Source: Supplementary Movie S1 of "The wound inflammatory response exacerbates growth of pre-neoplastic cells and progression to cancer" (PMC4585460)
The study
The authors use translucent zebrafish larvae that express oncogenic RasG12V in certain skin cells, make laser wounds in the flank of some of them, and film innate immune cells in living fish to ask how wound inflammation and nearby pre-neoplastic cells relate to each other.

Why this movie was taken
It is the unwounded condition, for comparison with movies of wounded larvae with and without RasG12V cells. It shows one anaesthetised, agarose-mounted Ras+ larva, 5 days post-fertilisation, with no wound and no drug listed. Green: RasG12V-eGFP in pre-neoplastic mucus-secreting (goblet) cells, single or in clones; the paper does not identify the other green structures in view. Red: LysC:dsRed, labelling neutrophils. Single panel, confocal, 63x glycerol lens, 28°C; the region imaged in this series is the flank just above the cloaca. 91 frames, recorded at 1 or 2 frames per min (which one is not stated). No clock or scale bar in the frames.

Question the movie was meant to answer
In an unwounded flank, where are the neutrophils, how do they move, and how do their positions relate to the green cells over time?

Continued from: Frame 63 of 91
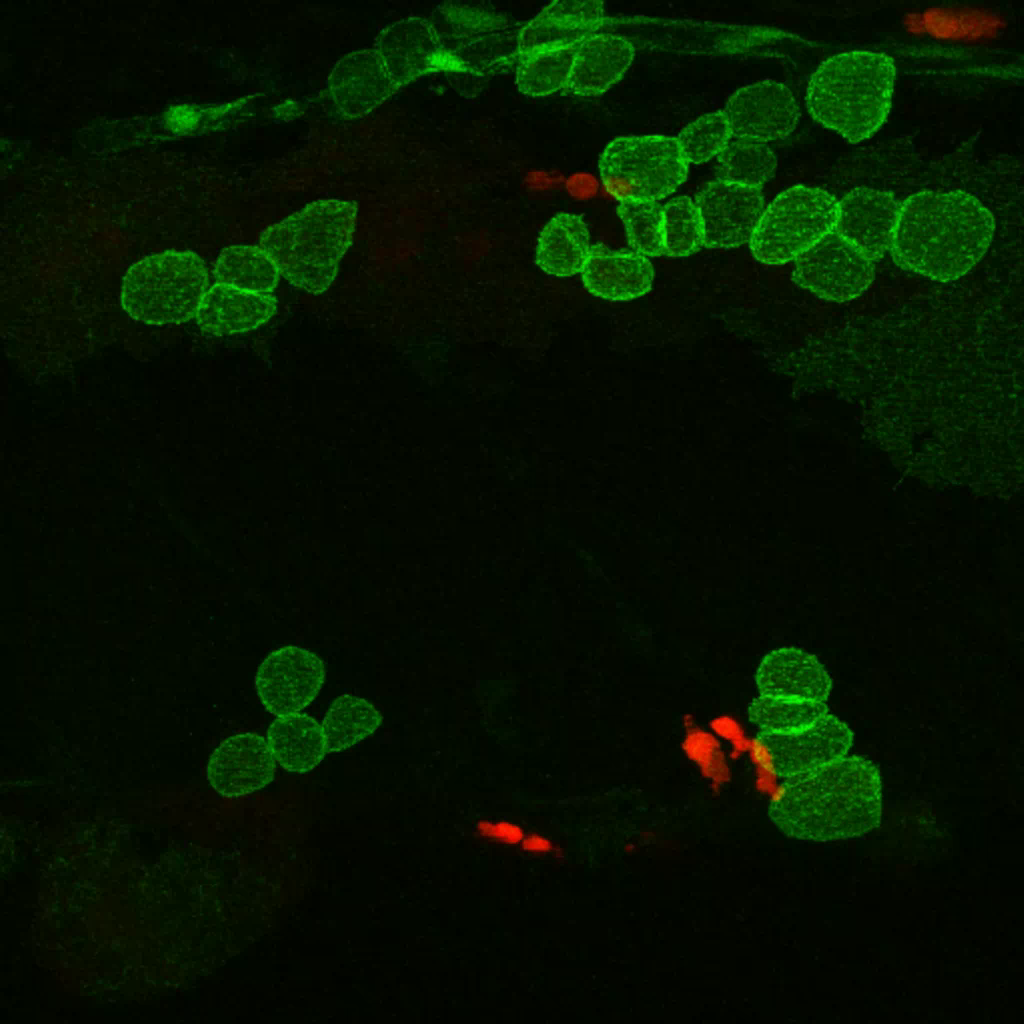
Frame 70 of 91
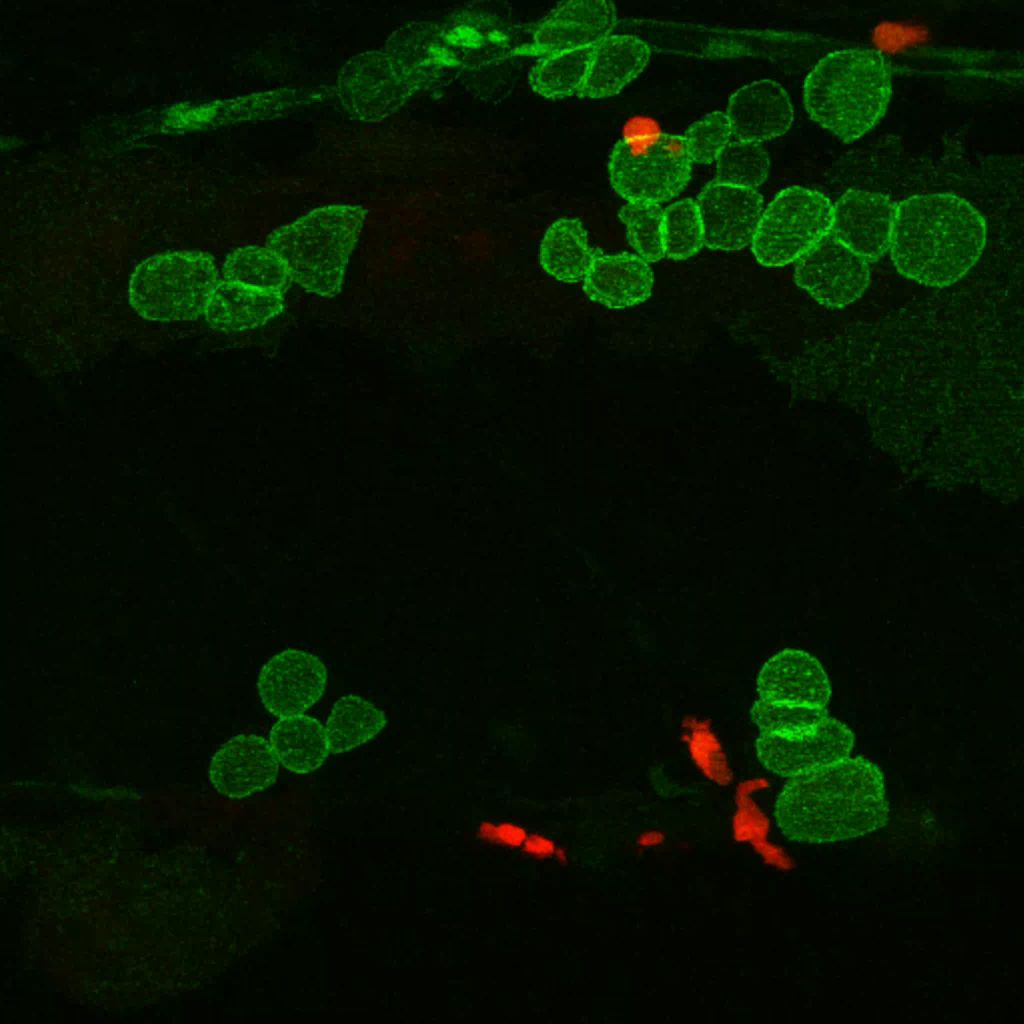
The slender neutrophil stops overlapping the foursome, but it does not leave. This encounter is the longest so far, with overlap lasting about fifteen intervals from its fourth crossing (7.5 or 15 minutes), roughly nine of them at the flank. It slides along the flank, gathers itself against the largest RasG12V cell and throws out lobes in several directions, as if polarity fronts compete. Within one interval it pulls off the cell, then stretches along its near corner with only a thin gap between them, so a cue or tissue plane at the RasG12V cell's border may still guide it. Its neighbour draws in its ragged lobes and stays put.

At the large cluster, a neutrophil remains over or under one RasG12V cell for several intervals, then extends a thin process past its edge and rounds up brightly there. This persistence shows that not all of these bodies are flow-carried; at least one cell crawls here, perhaps after leaving a vessel. The brightening may mean it moved shallower.

The strand neutrophil shortens and shifts up to a RasG12V cell. A faint eGFP-bearing structure appears beside the stationary neighbour and changes shape over three frames; its identity is unknown.

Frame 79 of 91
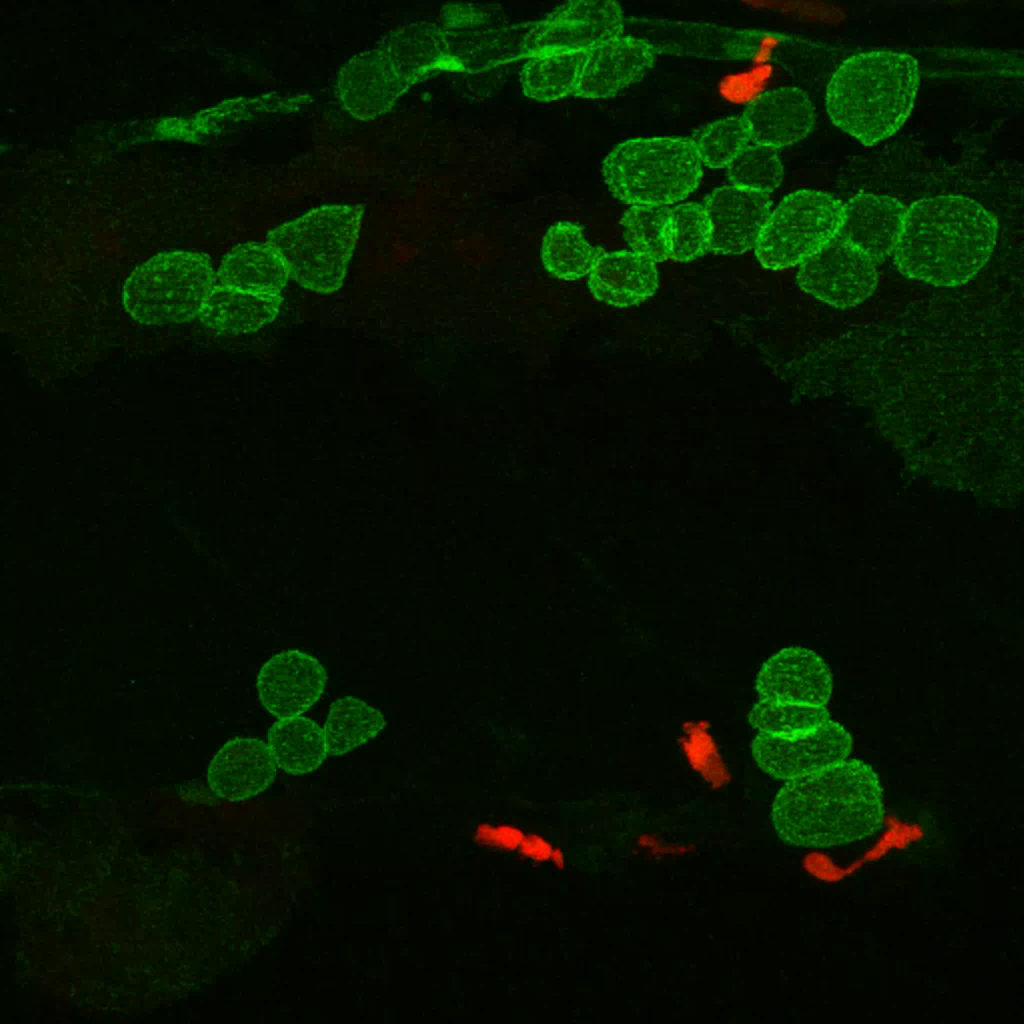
The slender neutrophil now goes around the foursome's largest RasG12V cell instead of crossing it, never leaving more than a sliver of space between them. It gathers at the near corner, stretches along the lower margin, briefly throws out a side branch, then reaches the far side as two broad ends joined by a thin neck. That shape fits a front pulling ahead while the rear lags, perhaps squeezed through a tight gap. Following the cell's outline suggests guidance by contact or a short-range cue, but the tissue plane around the cell could steer it equally well.

At the large cluster, the rounded neutrophil becomes plainly motile, confirming a crawling cell. Within three intervals it spreads ragged lobes over several smaller RasG12V cells, then compacts, leaves them and extends a process to the strand, its body still close to the last one.

The earlier strand neutrophil withdraws from its RasG12V cell, fades to a thin streak along the strand's outer side and largely leaves view. The neighbour and two-part body stay put. RasG12V cells remain intact, without neutrophil build-up.

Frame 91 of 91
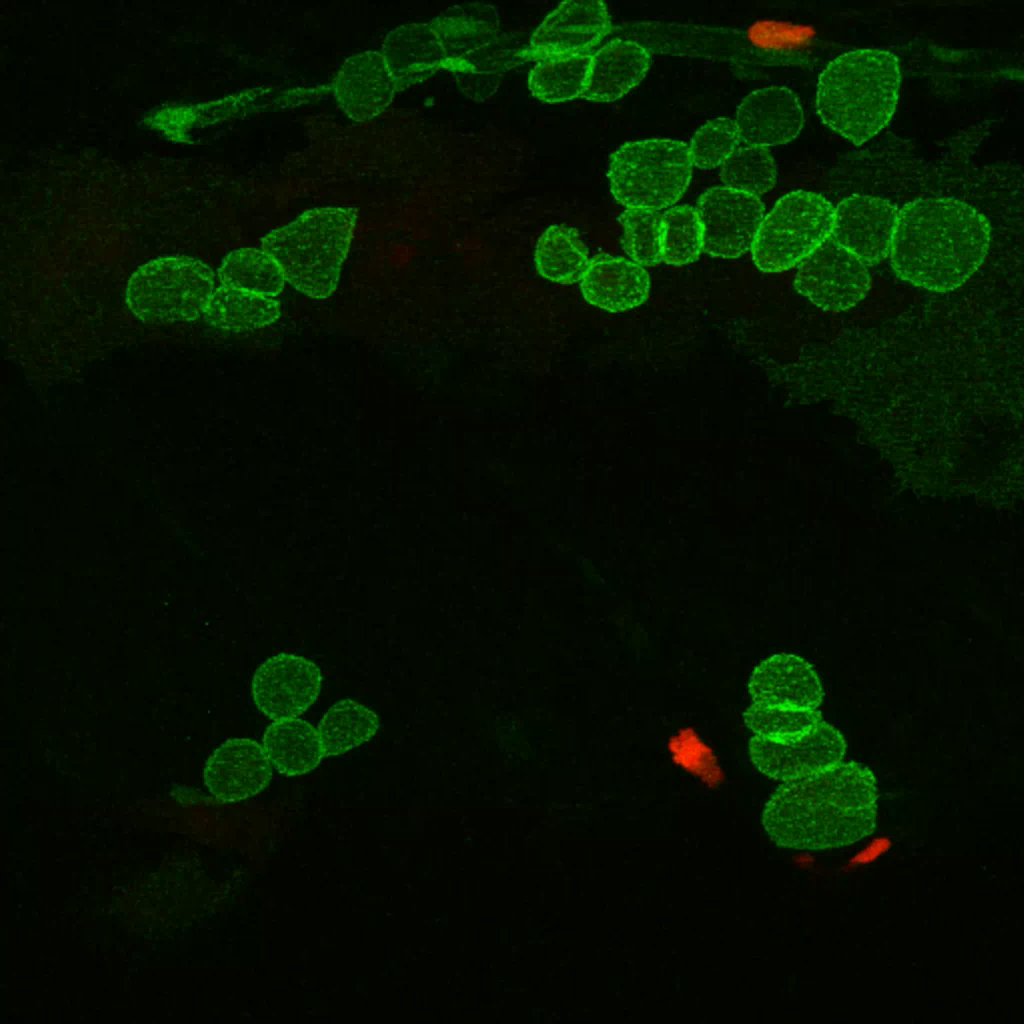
The slender neutrophil keeps probing around the foursome's largest RasG12V cell. It bunches over that cell's far corner, sends lobes outward, then rounds its leading end and lengthens its opposite end back under the cell's lower margin by frame 89. This resembles another polarity switch, and staying close for the whole interval suggests a local cue or a confining tissue plane.

In the final frame only pieces of it remain, but the fixed two-part body, the small fragment beside it and the faint eGFP patch near them fade at the same moment. The deepest layers are probably missing from this frame, so the cell has not left. The neighbour stays visible, so it probably lies shallower, and my earlier "touching" may have been only overlap.

The large-cluster neutrophil compacts, crawls back to the RasG12V cells beside the strand by frame 84, and then apparently crosses the strand and slips out of view. A separate neutrophil, probably the earlier strand cell returning, waits at the strand's outer edge, then moves in and elongates along it. Through the end, a few neutrophils visit intact RasG12V cells in unwounded skin; most visits are brief, but the slender cell has now stayed at one foursome since its fourth crossing. No accumulation develops.

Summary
In the unwounded flank, a few neutrophils crawl by changing shape while RasG12V goblet cells stay intact in the epithelium. Actin protrusion and rear contraction probably drive this movement, though neither is labelled. Over 45 or 90 minutes, depending on frame rate, one slender neutrophil repeatedly visits a foursome's largest RasG12V cell. It makes its first crossing by frame 4 (1.5 or 3 min), recrosses by frame 19 (9 or 18 min), and crosses again around frame 39 (19 or 38 min), each time moving away. From frame 53 (26 or 52 min) its behaviour changes: it crosses a fourth time, overlaps the foursome for about fifteen intervals, then from frame 70 (34.5 or 69 min) works around the largest cell's margin, still close at the end. Its stops and reversals suggest repeated repolarisation. Its neighbour reshapes almost in place. Other neutrophils crawl between the large cluster and the strand; some change depth, and one sinks below the skin after crossing the strand's edge. Neutrophils do not accumulate, and RasG12V cells are not visibly lost.

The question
The movie answers the question partly. Neutrophils are sparse, usually near the strand, large cluster or one foursome, while two other RasG12V groups receive no visits. They alternate between crawling, pausing and reversing. Frames 1 and 39 show overlap with RasG12V cells; frame 19 shows separation; frames 63, 70 and 79 show a longer stay and movement around one cell; frame 91 shows no build-up. Most encounters are brief, but one neutrophil passes from repeated crossings to staying at one foursome for the last 38 intervals (19 or 38 min). The wounded companion movies look different: many neutrophils crowd the wound in the Ras-negative larva and spread among the clones in the Ras-positive one. Attraction cannot be separated from tissue guidance or chance, because this is one fish without an unwounded Ras-negative comparison. Unresolved depth leaves contact uncertain, and the unstated frame rate and scale prevent measured speeds.

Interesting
1. One neutrophil repeatedly returns to the same RasG12V cell, first along nearly one line, then around its margin. In earlier work, LysC:dsRed cells patrolled control flank almost straight along the horizontal myoseptum, but turned often among RasG12V clones and stayed about 11 minutes at a clone in 4-5-day larvae (PMC3001901). A local attractant or a tissue track could explain the returns here. The returns are clear; the cause is uncertain. Compare tracks around control eGFP goblet cells, with tissue planes labelled and hydrogen peroxide production blocked.

2. The neighbouring LysC:dsRed cell stays put throughout, yet reshapes its lobes. It may be an adherent neutrophil, or a macrophage, since the lysC promoter also marks some macrophages (PMC1877083). Its lack of travel is clear; its identity is not. Add mpx and mpeg1 reporters and image for longer.

3. Faint eGFP lines cross the foursome's largest cell, equally with or without a neutrophil over it, so passing neutrophils do not seem to make them. They could be membrane folds, internal membrane or an overlapping cell edge. I have low confidence in any one. Fine depth stacks with separate membrane and junction markers would distinguish these, and comparison with control goblet cells would show whether Ras matters.

